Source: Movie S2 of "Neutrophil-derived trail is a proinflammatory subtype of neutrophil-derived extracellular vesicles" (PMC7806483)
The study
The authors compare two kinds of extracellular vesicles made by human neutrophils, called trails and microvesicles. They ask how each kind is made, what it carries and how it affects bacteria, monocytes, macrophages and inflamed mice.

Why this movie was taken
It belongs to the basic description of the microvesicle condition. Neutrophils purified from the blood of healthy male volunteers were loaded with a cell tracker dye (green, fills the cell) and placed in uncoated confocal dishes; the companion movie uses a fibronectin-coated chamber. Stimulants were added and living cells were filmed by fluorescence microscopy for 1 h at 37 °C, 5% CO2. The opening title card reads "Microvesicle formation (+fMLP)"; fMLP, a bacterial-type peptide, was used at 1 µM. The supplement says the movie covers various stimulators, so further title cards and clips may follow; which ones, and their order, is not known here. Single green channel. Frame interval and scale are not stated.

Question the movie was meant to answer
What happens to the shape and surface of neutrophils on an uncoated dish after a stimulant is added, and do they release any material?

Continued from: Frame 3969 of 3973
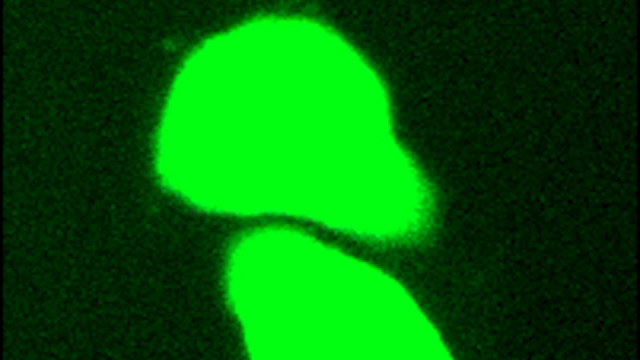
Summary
Human neutrophils attach to the bare dish, spread thin lamellae that hold little tracker-filled cytoplasm, and later remodel their surface, mostly without crawling. The movie gives them eleven stimuli, one clip each; frame interval and time of addition are not shown, so only frame numbers can be given.

Under fMLP (by frame 361), TNFα (by 721) and PMA (by 1081), one quiet cell per clip erupts in stalked or knob-tipped processes containing cytosol; under fMLP and PMA the margin first swells into a bright rim. Under TGFβ (1153–1441), touching cells draw in and separate, with a few small buds. Under C5a (1513–1801), a cell stays anchored and extends thin processes. Under S100B (1873–2161), a flank sprouts thin processes just before the cell contracts. There and under LPS (2233–2529), HMGB1 (2593–2889), IL-4 (3313–3609) and L-NAME (3673–3969), cells contract, smooth and bulge over failing lamellae, with brief short knobs under LPS, IL-4 and L-NAME. Under IFNγ (2953–3249), a cell rounds up, leaving its strands behind.

Cortical contraction with weakening membrane–cortex links and adhesion could explain these courses, but neither myosin nor cortex was labelled.

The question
The movie answers this largely. It clearly shows shape change: spread neutrophils bud, or contract, smooth and bulge (frames 361, 721, 1081, 2161, 2529, 2889, 3609, 3969). Some release is likely. The clearest case is under LPS (by 2529), where a knob rises off a cell, lies free in the gap, and a similar body then drifts by. Under fMLP (by 361), free fragments are almost absent before the burst and up to about six at once drift past after it, as a long stalk is lost. PMA (by 1081) and L-NAME (by 3969) each offer a bead standing clear of the margin. Single fragments cannot be followed without a break, however, and many knobs shrink or vanish without visible departure. Several remnants fit retracting lamellae, and the body beside the C5a cell probably settled from the medium. Without untreated cells or pre-stimulus views, no response can be attributed to its stimulus; neutrophils also release vesicles spontaneously [PMC7766779]. The smallest vesicles may be invisible.

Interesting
First, quiet cells often change abruptly, and similar contraction follows unrelated agents, even L-NAME. This could mean a shared late step, such as calcium entry with myosin activation, or light stress. I am confident of the pattern, but not of its cause. Test it with unstimulated cells, varied light dose, a calcium reporter, and blebbistatin (a non-phototoxic form).

Second, cytoplasm bulges over lamellae as these fray or disappear, under S100B, LPS, HMGB1, IL-4 and L-NAME. Pressure may be pushing through weakly supported edges, perhaps in dying cells. I am fairly sure of the bulging and unsure of its meaning. Actin and membrane markers, with annexin V and a dye that enters only leaky cells, would separate active protrusion from death.

Third, beads seem to arise by two routes: outward budding, in PMA from a swollen rim that breaks into knobs (also fMLP, TNFα, LPS), and breakup of withdrawing edges (HMGB1, IFNγ). S100B shows both, since its processes grow before the edge recedes and bead afterwards. Vesicles from an uncoated dish may therefore include trail-like remnants. My confidence is moderate. A membrane dye with faster, higher-resolution imaging, comparing adherent with suspended cells, could test this.

